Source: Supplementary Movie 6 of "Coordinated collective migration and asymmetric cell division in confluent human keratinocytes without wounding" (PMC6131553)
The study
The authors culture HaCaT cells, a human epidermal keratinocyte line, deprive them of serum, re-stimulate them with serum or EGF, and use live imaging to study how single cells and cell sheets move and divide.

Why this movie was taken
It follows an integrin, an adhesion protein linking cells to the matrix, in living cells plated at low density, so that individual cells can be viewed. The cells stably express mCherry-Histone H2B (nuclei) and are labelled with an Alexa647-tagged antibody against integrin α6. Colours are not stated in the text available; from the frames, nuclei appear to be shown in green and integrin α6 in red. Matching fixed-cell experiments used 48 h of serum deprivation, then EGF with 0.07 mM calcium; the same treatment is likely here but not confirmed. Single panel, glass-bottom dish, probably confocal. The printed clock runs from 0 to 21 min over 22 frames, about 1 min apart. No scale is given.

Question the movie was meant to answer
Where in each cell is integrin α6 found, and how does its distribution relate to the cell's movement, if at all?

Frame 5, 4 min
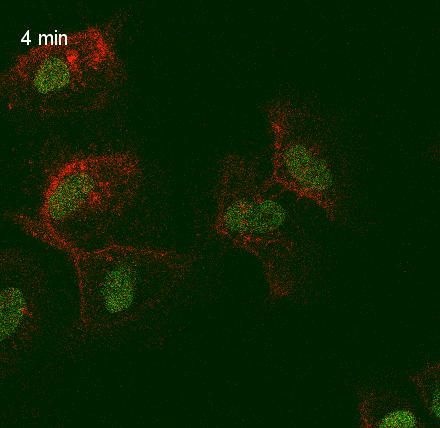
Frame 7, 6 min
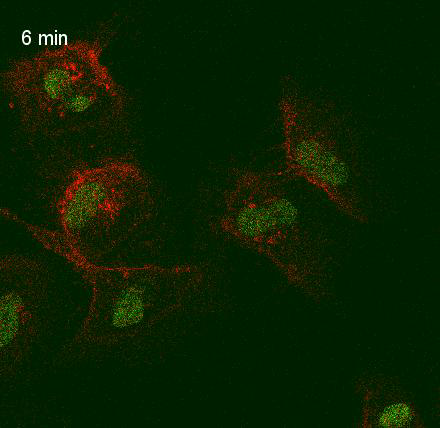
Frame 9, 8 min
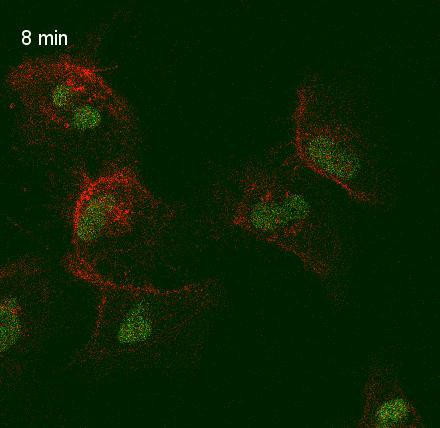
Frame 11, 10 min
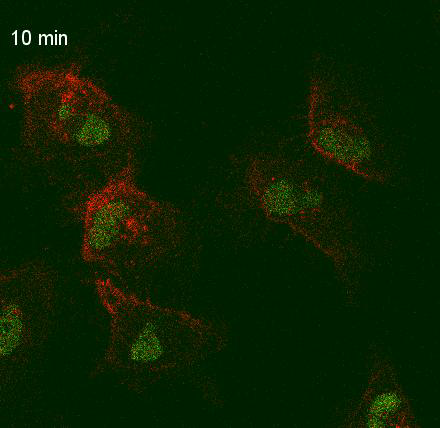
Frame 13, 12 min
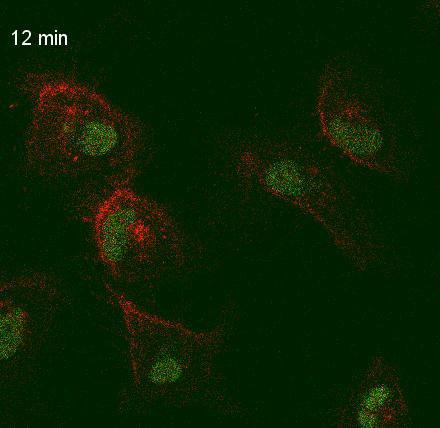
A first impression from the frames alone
Nuclear signal passes from one body to another about a nuclear diameter away as the cell changes heading and its α6 rim shifts. Seen: one rounded H2B body is present to 4 min; a small second body appears on one side at about 5 min and grows while the first shrinks and vanishes by about 13 min. Over the same period the nuclear path changes from nearly straight to oblique, and the densest rim α6 moves from one upper corner (about 3-7 min) along the rear to the opposite corner (about 10-13 min). The new body appears on the flank that had been α6-rich. Inference: a lobed nucleus may be squeezing past an internal constriction, such as a keratin or actin bundle, on an open surface with no external pore, while the rear is remodelled. Rotation of a lobed nucleus through the optical section could give the same picture, but the neighbouring crescent cell's nucleus stays stable, which argues against general focus drift.

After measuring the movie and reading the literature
Nuclear signal moves between two lobes while crawling
In one of eight crawling skin cells the DNA label fades from one rounded body and fills a second one ahead of it over about 8 minutes, but because only one thin optical slice was filmed we cannot tell whether a flexible nucleus flowed through a waist or a lobed or double nucleus tilted through the slice.

No test available here can settle what this event is: that needs volume imaging, and the movie is one z-plane. The nearest substitute, conservation of H2B in the slice, came out against simple transfer: the total dips 20-25% midway.

What is seen, in 1 of 8 nuclei: the uppermost keratinocyte has one rounded, slightly notched H2B body until 4 min. At 5 min a small second body appears ahead and to the right; it grows as the first shrinks, they are about equal at 7 min, and the first is gone by about 13 min. This is far above noise; neighbouring nuclei, the debris spot and frame differences show no drift or splice. The densest rear α6 swings from right to left over the same minutes.

Two details of the first reading change. The oblique nuclear path is mostly the hand-off itself: each body alone moves at about 65-72° and the cell outline turns slowly. And the new body arises towards the front, roughly along the heading, not beneath the densest rear α6.

For one flat, lobed nucleus passing chromatin forward: areas are nearly complementary (0.87-1.02), spacing is nearly constant, and faint H2B joins the bodies, several-fold above the glow outside. Against: the H2B dip, dimming of the shrinking body, a 40° turn of the axis, and a volume of 0.58 if the bodies are round. The central cell loses and regains lobes while its in-slice total swings nearly two-fold, so chromatin does leave the slice; that cell supports tilting rather than squeezing. The stable crescent nucleus excludes focus drift, not rotation within one cell. My odds for this cell: redistribution 40%, tilting or rolling 38%, two nuclei 17%. Cause is untested: no actin, keratin or lamin is imaged, and the α6 link is coincidence in time, once.

Lobed or notched outlines occur in 4 of 8 nuclei. In the one comparable movie, confluent Movie 7, I saw no hand-off by eye (0 of 1); z-projected movies were only sampled.

The paper uses the movie to relate integrin polarity to direction; Figs 2 and 4 and the text and supplements searched do not mention the event. The nearest opened paper holds that soft nuclei are reshaped by moving cell boundaries within migration times; fish keratocyte stress fibres roll. What remains new is one lobe-to-lobe hand-off in a keratinocyte: a modest case of a known kind.

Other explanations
1. One lobed nucleus tilting or rolling through the single z-plane, about 38%. For: single z-plane stated; the body axis in frames 6-9 lies within about 20° of the heading, as forward rolling would give; the in-slice H2B dip and dimming above; the central cell's lobe vanishes (frames 11-13) and two lobes return (frames 18-22) while its in-slice H2B goes 46k, 31k, 44k, 24k. The first reader's stable neighbour excludes general focus drift only, not rotation in one cell. Against: near-complementary areas and nearly constant spacing would be partly coincidence.
2. Two nuclei in one cell taking turns in the slice, about 17%. For: rounded, separate outlines in frames 8-10; segmentation separates them from frame 7. Against: signal bridge; notched or elongated single outline before and after.
3. Focus drift, splice or compression, about 3%: other nuclei are unaffected at those frames.
4. Mitosis or nuclear breakdown, about 2%: no condensed chromatin, and the cell crawls on with one nuclear body.
α6 rim shift: concurrent in 1 cell; direction of cause cannot be told.

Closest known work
Nearest paper opened: PMC8730821, a Perspective arguing that nuclei are soft, with excess lamina area, and are reshaped by moving cell boundaries during spreading and migration over minutes. Same: nuclear shape change on that timescale without an external pore. Left as new: only the lobe-to-lobe hand-off of in-slice signal in a keratinocyte with a concurrent α6 rim shift, in one cell.
PMC6050267 (opened): fish keratocyte stress fibres roll as a wheel; cites earlier work suggesting that the cell body rolls. Same: epidermal cell crawling on a flat surface, out-of-plane rotation. Differs: fish, stress fibres tracked, no lobed nucleus in the passages read.
PMC5371643 (opened): review; lobed leukocyte nuclei joined by thin nucleoplasm. Same: linked lobes. Differs: cell type; no transfer in the passages read.
PMC10309577 (abstract opening only, not opened): segmented neutrophil nuclei tested in narrow channels; differs in external confinement.
PMC4796365 (abstract opening only, not opened): perinuclear Arp2/3 actin deforms dendritic-cell nuclei in constrictions; differs likewise.
PMC5610935 (abstract opening only, not opened): p63 loss alters keratinocyte nuclear shape; no live lobe dynamics in that opening.

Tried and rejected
Conservation of H2B as a test of transfer: came out against it (20-25% dip), but is not decisive because the slice loses signal in the central cell too. Round-body volume conservation: fails (0.58 of expected at half-way). Bridge as proof of a neck: exceeds the outside glow at matched distance, but light from above or below is not excluded. Bodies fixed in the cell: holds left-right only, and the outline is rough. Abrupt turn of the cell: rejected, the outline turns gradually. The central cell as a second example of squeezing: withdrawn, its large swings in H2B favour loss from the slice. Automated low-solidity search: in Movie 7 its hits include mitoses and image-edge nuclei; in Movies 13 and 14 the tracking run returned no counts. Neither is used as a negative. Movie 12 was opened (call list, Movie 12 not among the frames viewed) and no result is drawn from it.

